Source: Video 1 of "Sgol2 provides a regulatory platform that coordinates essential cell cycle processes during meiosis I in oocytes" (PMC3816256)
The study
The authors compare oocytes from Sgol2 knockout mice with control oocytes, and with knockout oocytes given normal or mutant Sgol2 mRNA, to ask what Sgol2 does during the first meiotic division.

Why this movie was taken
It is the control for the live-imaging series. A control oocyte (labelled "Control"; the matching figure uses litter-mate controls) was injected at the prophase-arrested germinal vesicle (GV) stage with two mRNAs, held in arrest so the proteins could be made, then released and filmed in culture at 37°C. H2B-mCherry (red) marks chromosomes; GFP-MCAK (green) is a tagged microtubule-depolymerising kinesin. Single panel; each frame is a projection of a confocal z-stack. General methods give 8 to 16 sections, 1.5 or 2.0 µm apart, every 5–10 min for 12–14 h; the exact interval for this movie is not stated. No clock or scale bar is visible in the frames seen.

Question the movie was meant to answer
In a control oocyte, where is MCAK over time, and how do the chromosomes move and become arranged?

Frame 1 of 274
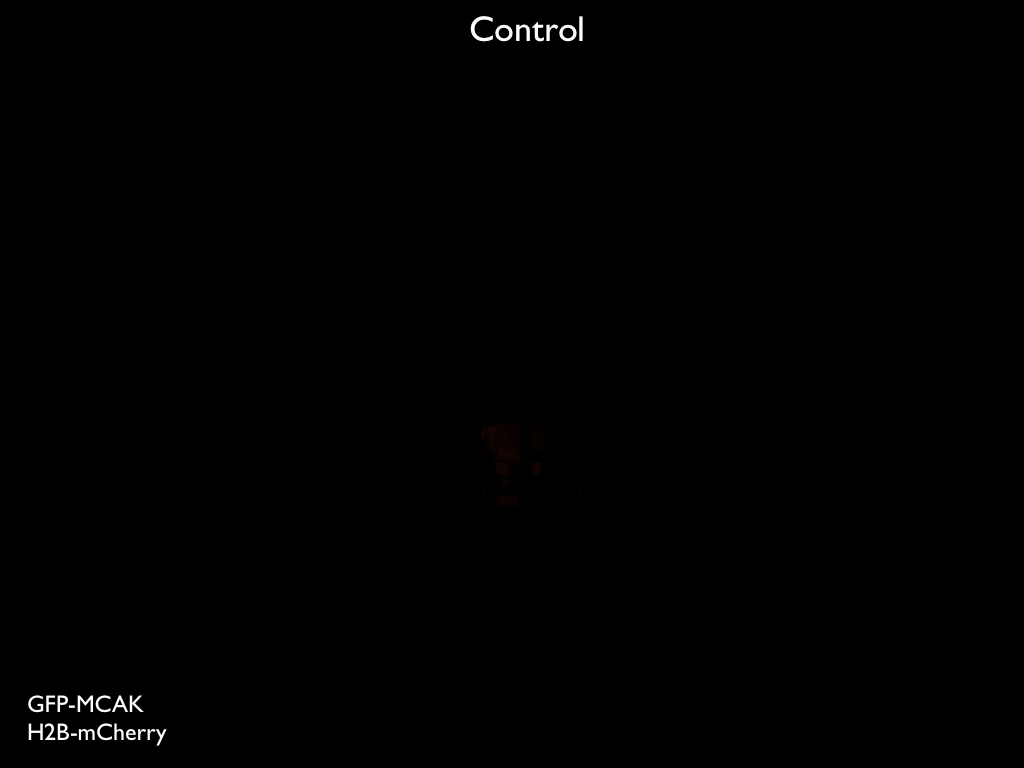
The mouse oocyte is a large cell that waits in prophase I with its DNA inside the germinal vesicle. Its 20 bivalents are homologous pairs linked by crossovers and by cohesin along the chromosome arms. After release, Cdk1 activity normally rises, the nuclear envelope breaks down, and a spindle forms without centrioles. Over several hours, kinetochores capture microtubules, and wrong attachments are released until the two homologues of each bivalent are pulled toward opposite poles. Separase then cuts arm cohesin, while shugoshin with PP2A is known to protect cohesin at centromeres, so sister chromatids stay together for meiosis II. MCAK shortens microtubules from their ends and, in other cells, helps remove faulty attachments when it sits at centromeres. This control sets the normal timing and placement of MCAK and the normal course of chromosome alignment, against which loss of Sgol2 can be judged.

At this moment, the oocyte's chromatin reports only weakly: H2B-mCherry lies in one small, uneven group, and GFP-MCAK cannot be distinguished. The very dim, coarsely compressed image hides individual bivalents and the nuclear boundary, so I cannot tell whether the germinal vesicle is still intact, and the missing MCAK signal does not show that the protein is absent.

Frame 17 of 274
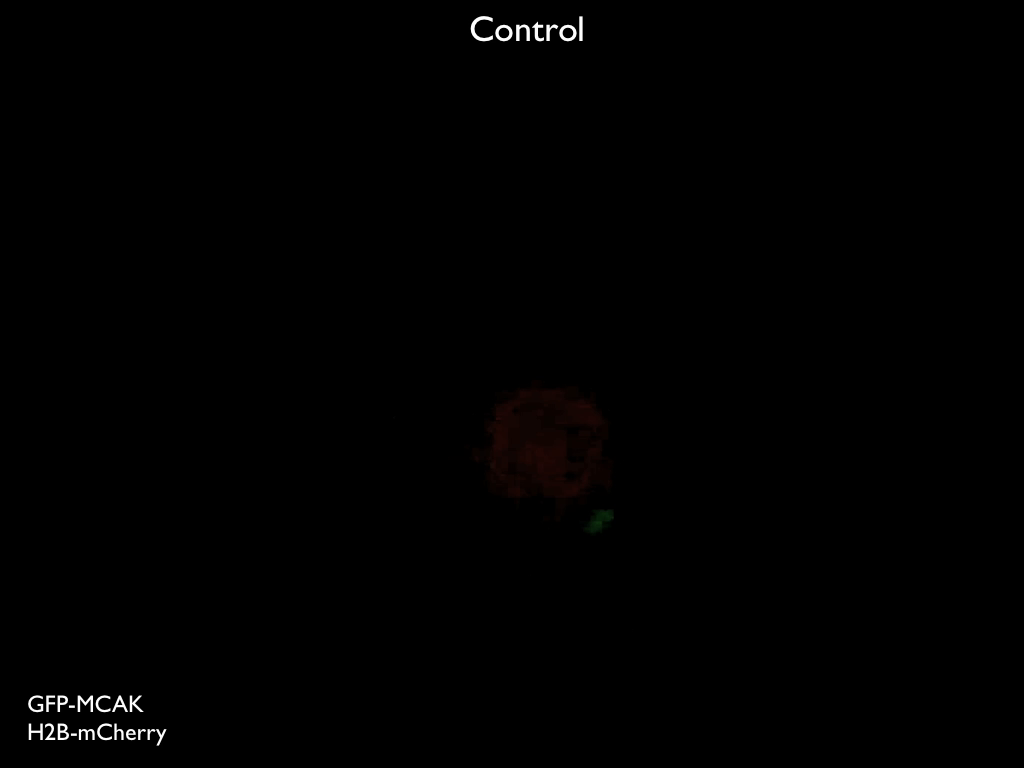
The oocyte's H2B-mCherry signal now fills a compact round territory with a brighter, incomplete rim and a bright interior, which fits chromatin inside an intact germinal vesicle, or 20 bivalents that have not yet spread after its breakdown. No envelope marker is present to separate these. The small group in the first note was probably only the detectable part of this same domain. H2B-mCherry may still be accumulating from the injected mRNA, though poor encoding of such dim frames could also explain the gain.

GFP-MCAK becomes visible as a single spot just outside the chromatin, then grows brighter and longer. It does not overlap the H2B-mCherry, so this pool is not sitting at the centromeres. It may be MCAK at a microtubule-organising centre, since mouse oocytes assemble spindles from several such centres and some lie close to the nucleus, but a clump of overexpressed protein would look similar. Any weaker MCAK on the chromosomes would be missed at this signal level.

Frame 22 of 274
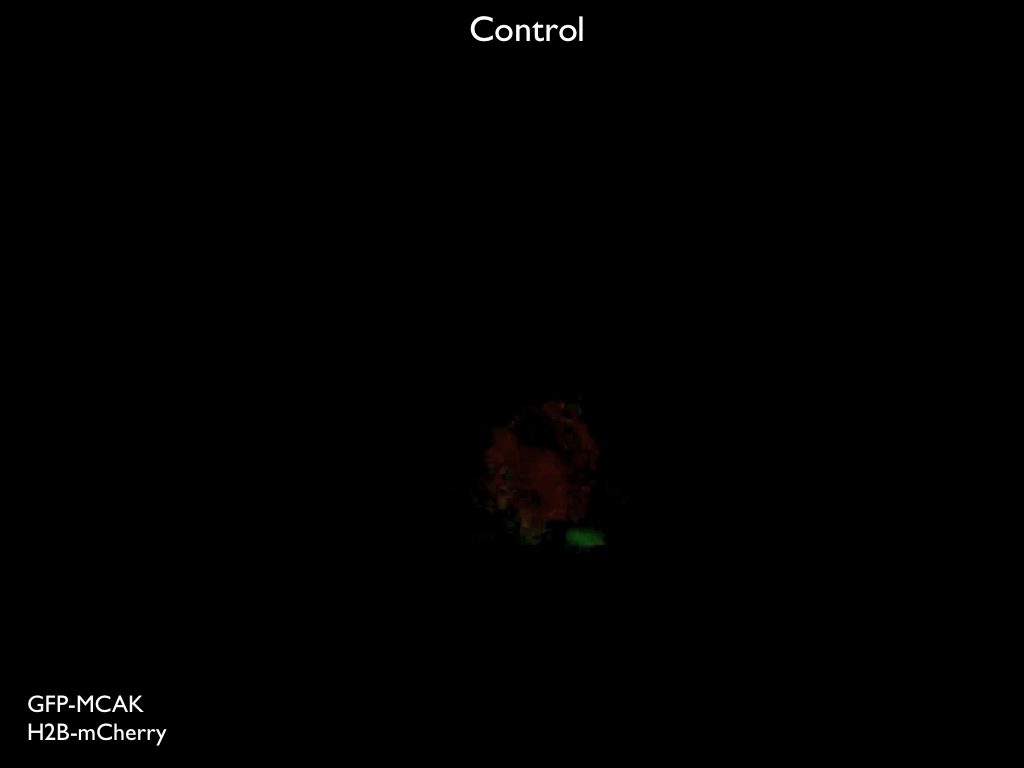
The oocyte's chromatin and its MCAK pool have drawn closer together, and the chromatin territory is contracting. The territory shifts toward the MCAK side by about a third of its own width and loses roughly a third of its area, while the MCAK pool, now brighter and broader, moves less. Some of this shift may be drift of the oocyte. The oocyte may be gathering microtubule-organising centres toward its nucleus or newly released bivalents, as mouse oocytes are known to do around envelope breakdown, but a drifting aggregate remains possible. Faint GFP-MCAK flecks also appear along one side of the chromatin border, some mixed with H2B-mCherry. They may be a second, weaker microtubule-organising pool on the chromatin surface or the first MCAK on chromosomes, though overlap in a projection and coarse encoding of such weak signal could produce the same flecks.

Within the territory, chromatin is less even: a dense inner mass sits beside a dark gap, bordered by a thin outer rim. The gap could be the nucleolus, which excludes chromatin in a germinal vesicle, or space opening between condensing bivalents. Contraction fits condensation, but no separate bivalents or spindle-like arrangement can be seen, so envelope breakdown still cannot be placed.

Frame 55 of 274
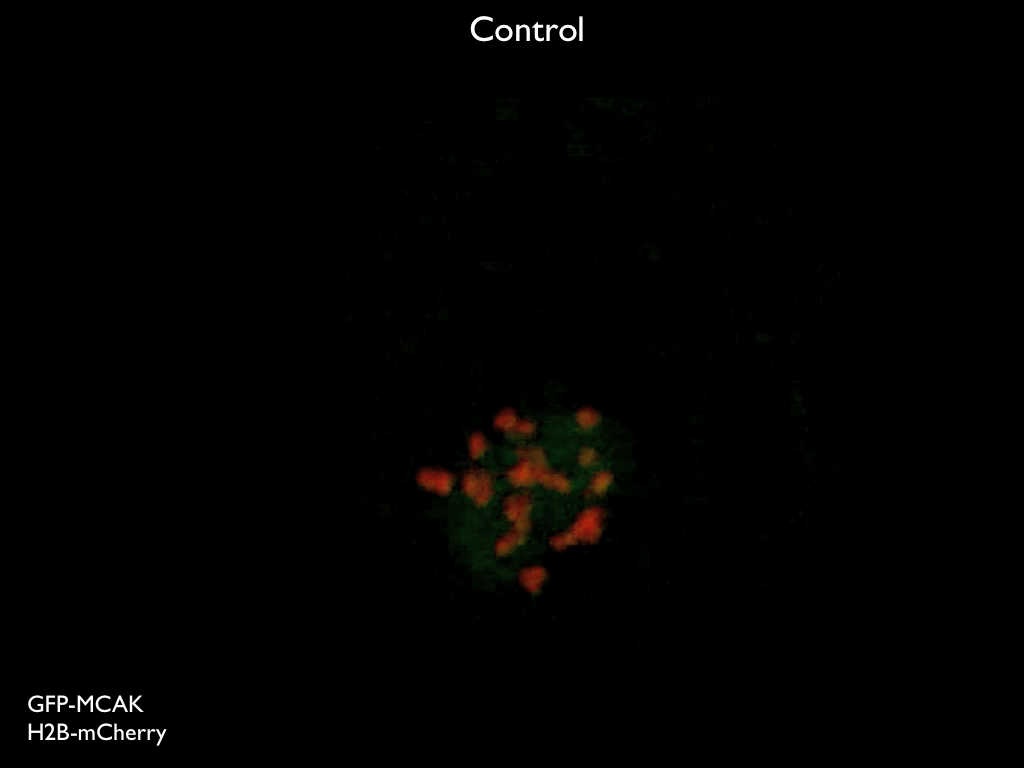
The oocyte has passed into prometaphase: its chromatin condenses, breaks into separate bodies and spreads over a growing MCAK-rich domain. H2B-mCherry first tightens into thick strands, then a few bivalents detach while most stay clumped; only later does the clump open into more than a dozen bodies, some probably overlapping bivalents. Envelope breakdown probably came early in this interval, though without an envelope marker this is an inference.

A second MCAK pool forms beside the chromatin. Both pools then broaden, dim and merge into a faint domain among and around the bivalents. This makes the inert aggregate suggested earlier less likely and favours MCAK on microtubule-organising centres that are building a common microtubule mass. In other mouse oocyte studies, such a mass pushes bivalents outward before they align, which could explain this scattering. The bivalents have not formed a plate. Some overlap MCAK, but discrete centromeric spots are not resolved.

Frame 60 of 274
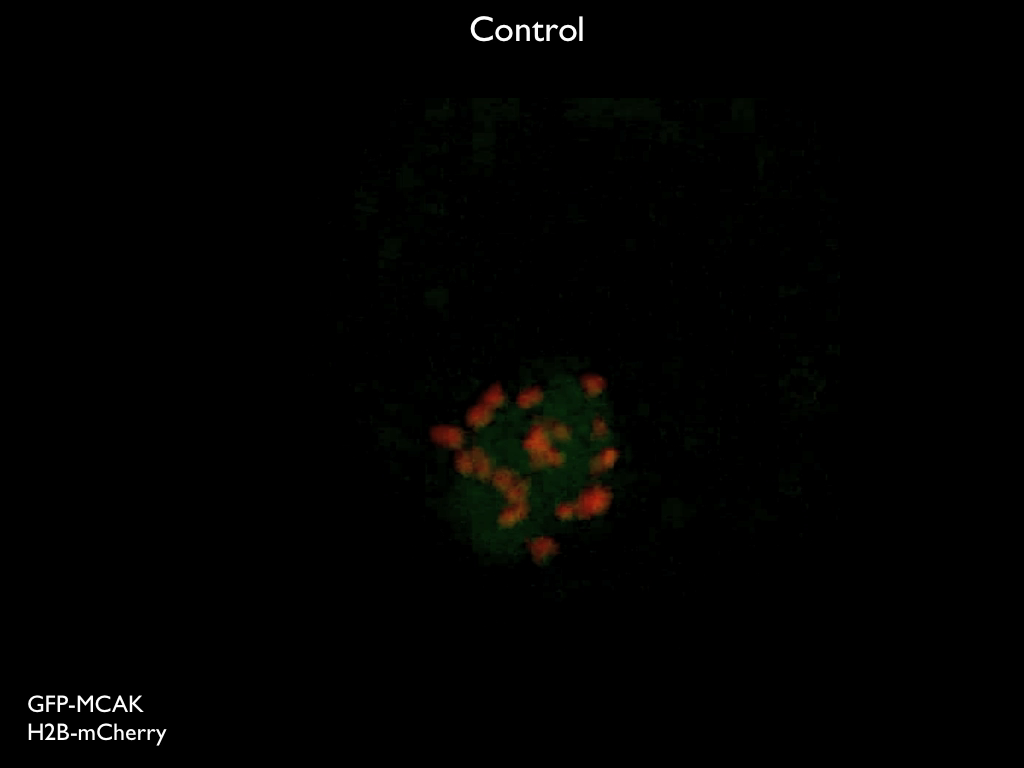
The oocyte is still in prometaphase, and its bivalents now sit mostly around the edge of the MCAK-rich domain. One upper bivalent has left its neighbour and come to lie end to end with another, making the rim more continuous, while the central group has drawn into a compact hook. Most other bodies keep their relative places. The whole assembly shifts together, which could be spindle movement or drift of the oocyte.

GFP-MCAK fills the space between the bivalents a little more evenly, as expected if it marks a rounded microtubule mass with chromosomes on its surface. Other mouse oocyte studies describe bivalents moving over such a mass to form a ring-like belt before stable attachment. The central group may therefore lie on the near or far face, which a projection cannot separate from the interior. Overlap of MCAK with some bivalents still shows no clear centromeric spots, and no plate or defined poles have formed.

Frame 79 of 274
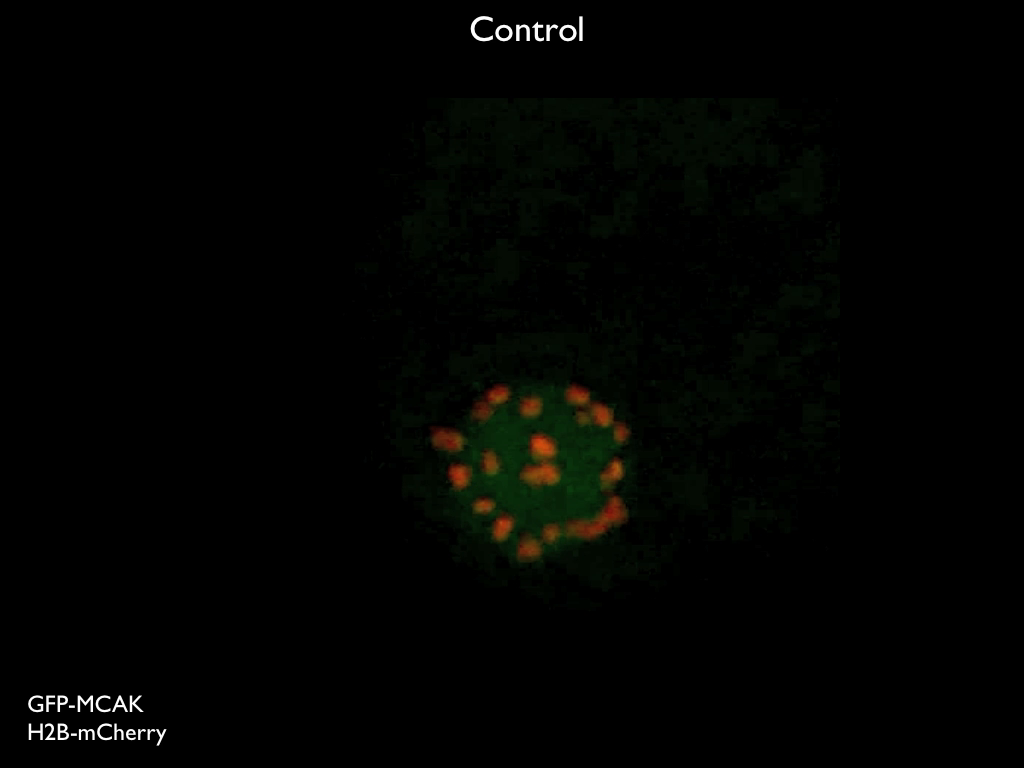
The oocyte has arranged most of its bivalents into a nearly complete ring around a rounder, more evenly filled MCAK domain. Change is modest at first, as the central hook opens into a chain reaching the lower-left bivalents. The chain then breaks, its lower members reach the rim, and the upper-right bivalents also move outward. Bivalents now border the formerly bare lower-left lobe of MCAK.

This strengthens the case for the belt described in other mouse oocytes, where chromosomes move over the surface of a spherical spindle to the rim of its future equator (PMC12457643). Bivalents scattered over a whole sphere should project across its middle too, so the ring probably shows a belt viewed near the spindle axis, although spindle rotation may contribute. Outward microtubule pushing, perhaps by chromokinesins on chromosome arms, could drive this spreading and expose kinetochores to microtubules. A small group remains inside the ring: a single body, a wider one that is probably two bivalents touching, and another nearer the left rim, possibly over a face or still inside. MCAK still looks mainly diffuse, without resolved centromeric spots, and the ring alone does not show correct attachment.

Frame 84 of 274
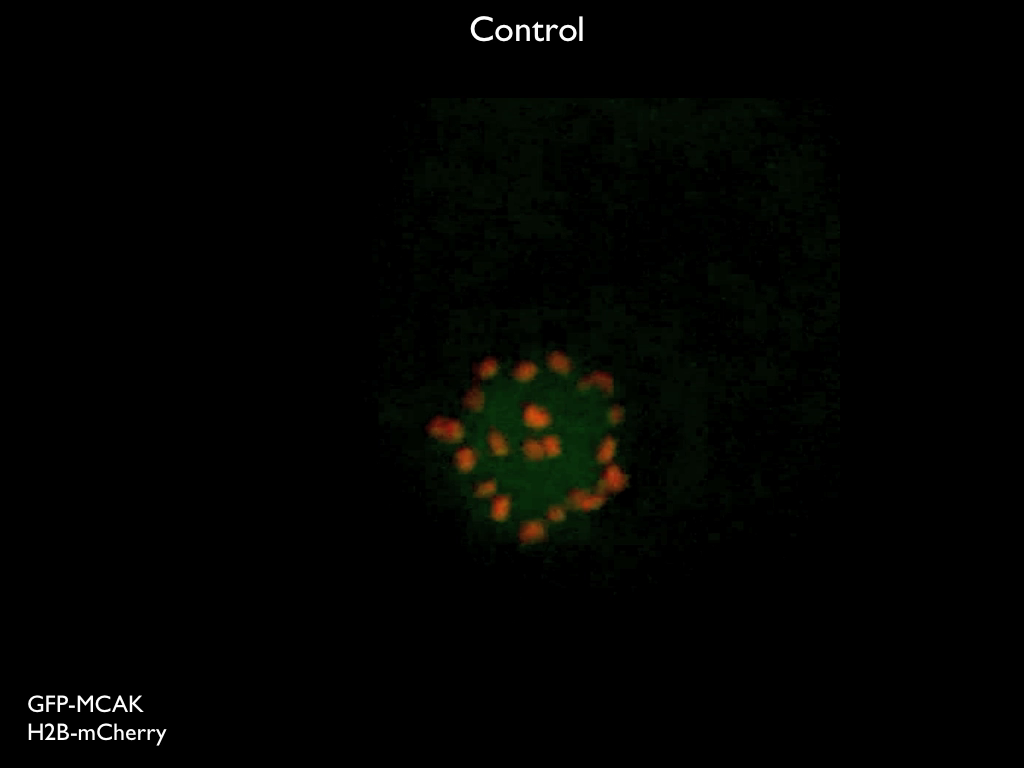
The oocyte remains in prometaphase, and its bivalents are spacing out further around the MCAK-rich domain. An upper bivalent that lay slightly inside the ring has reached its edge, while the upper-left pair and the lower-right chain open into more distinct bodies. The ring grows a little taller and its upper gap narrows. Because neighbours move by different amounts during the overall shift, the bivalents are probably being repositioned individually on the microtubule mass, although tilting of the assembly could contribute.

The broad inner body now resolves into two, so at least four bodies lie inside the ring. About 19 bodies are visible, close to the 20 expected if the homologues are still joined. The inner group persists, so the belt is incomplete or seen obliquely. GFP-MCAK stays diffuse between bivalents, without clear centromeric spots; weak centromeric MCAK could be hidden by the bright H2B-mCherry.

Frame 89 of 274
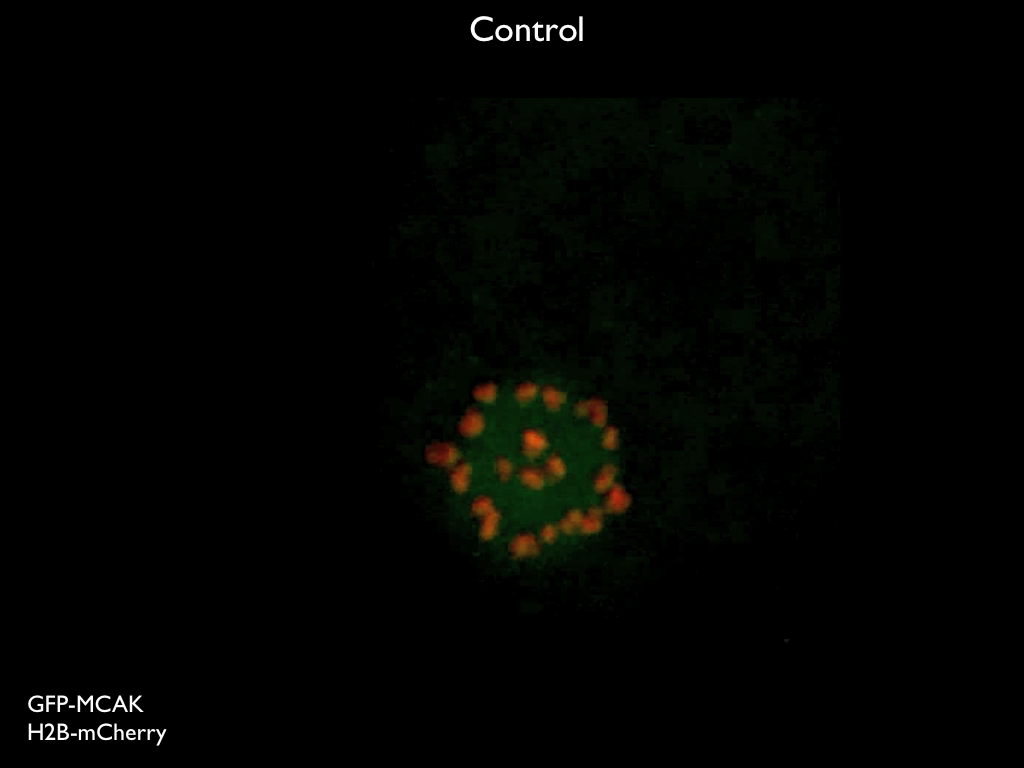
The oocyte is still in prometaphase, and its bivalents keep the belt arrangement while making small individual moves. The whole assembly travels together, consistent with spindle movement or oocyte drift, but some neighbours behave differently. An upper bivalent comes back toward the one beside it, the lower-left pair draws together, and the two touching inner bivalents pull apart. Such moves in both directions fit changing, unstable microtubule attachments, though tilting could contribute. The ring is also slightly shorter again, so its earlier increase in height was probably fluctuation or tilt, not steady spreading.

All four inner bodies persist, so the belt has not taken them in. GFP-MCAK still fills the space between bivalents and extends faintly past the rim, as expected for microtubules continuing beyond them. Several bivalents have patches of overlapping MCAK signal, but these could come from the spindle pool above or below, so centromeric MCAK remains unproven. No plate or defined poles are visible.

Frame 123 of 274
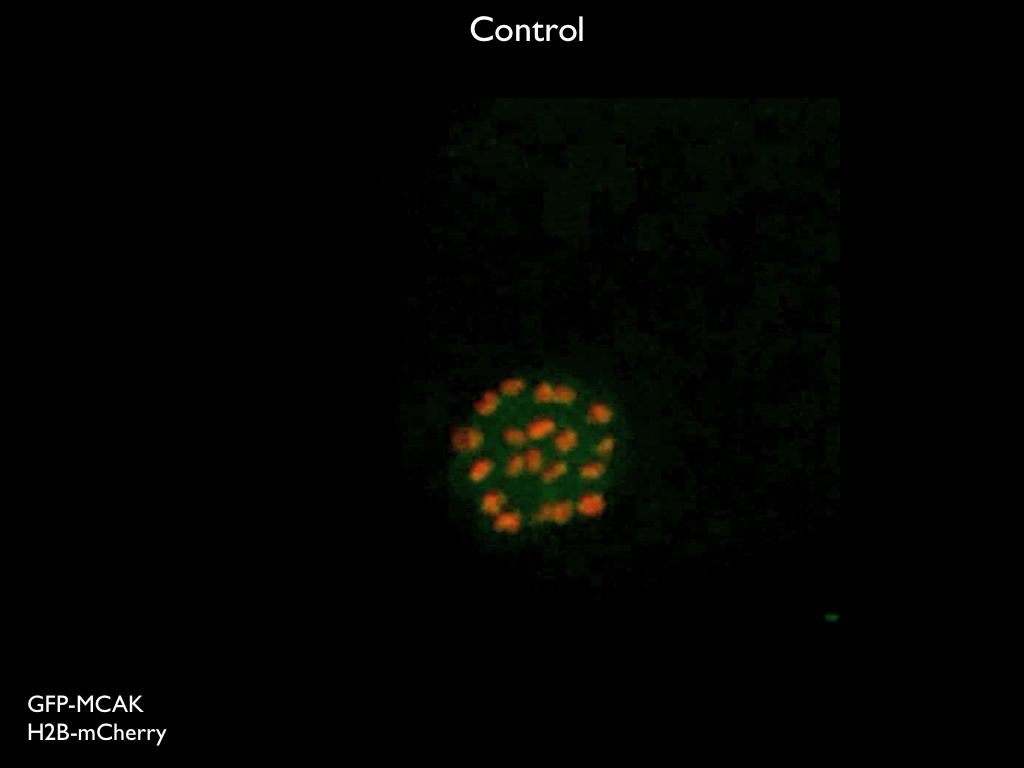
The oocyte is drawing its bivalents into a more compact arrangement, and the belt is giving way to a filled disc. Early on, one bivalent from the lower-left rim and one from the lower-right chain move inward, raising the inner group from four to six. From then on the ring narrows steadily, by about a fifth in width, as the outlying bivalents at its left and lower right are pulled in; the MCAK domain shrinks more modestly. About 20 bodies can now be counted, as expected if all homologues remain joined.

In other mouse oocytes, the belt becomes a metaphase plate as the spindle becomes bipolar, and bivalents that move into the inner part of the equator are stretched earlier than those left at the rim (PMC12457643). This may therefore be early congression viewed near the spindle axis, though tilt could contribute. Several bivalents look elongated, perhaps from tension or changed orientation.

GFP-MCAK remains diffuse between bivalents. Stronger overlap on some rim bivalents late in the interval may be chromosomal MCAK, but centromeric placement remains unresolved.

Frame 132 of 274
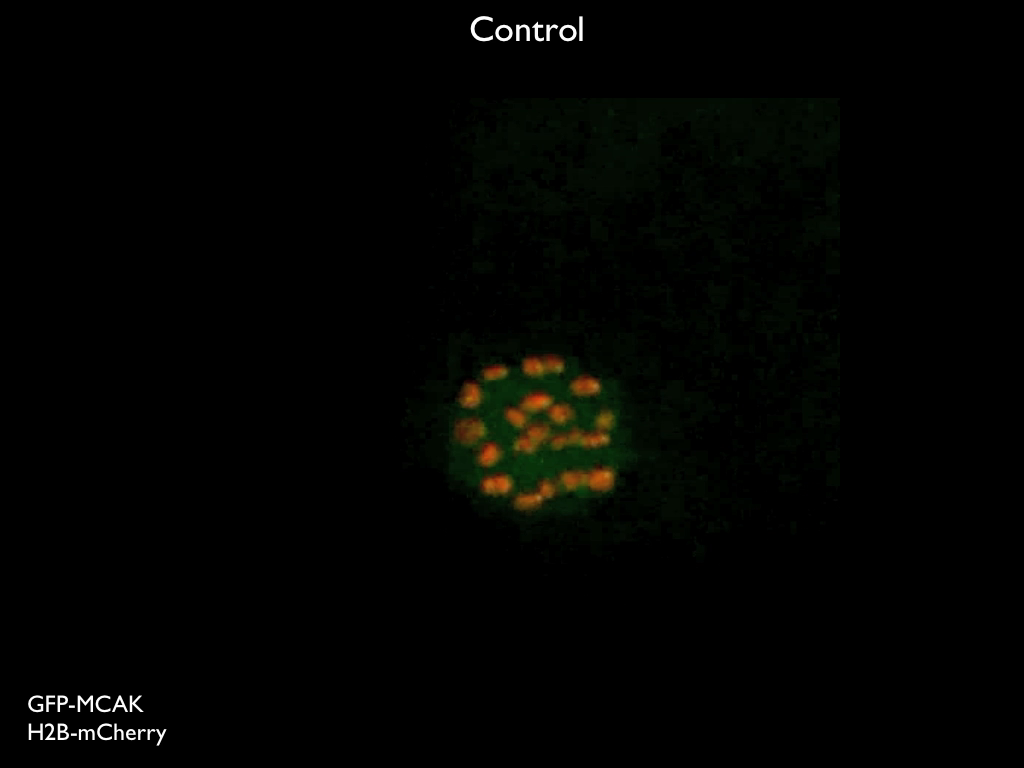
The oocyte keeps its filled-disc arrangement rather than compacting further: about 14 bivalents still edge the MCAK-rich domain, six lie inside, and the overall width barely changes. Congression therefore seems to have paused, with local adjustments continuing. At first most bivalents keep their places as the assembly shifts. Then a lower-rim bivalent closes on the lower-right chain, and an inner one extends toward the right rim, leaving an MCAK-filled gap between two rows.

Late in the interval, many bivalents look longer, often two-lobed, along roughly the same direction. This could mean that homologues are being pulled toward opposite poles along an axis now partly in the image plane, but movement during z-stack acquisition could stretch them similarly. A left-rim bivalent appears hollow, as expected for homologues joined by two crossovers.

Small GFP-MCAK-rich points appear on several bivalents, which may be chromosomal, perhaps centromeric, MCAK. They are still barely stronger than the uneven overlap of the two signals, so they are a hint rather than a clear relocation.

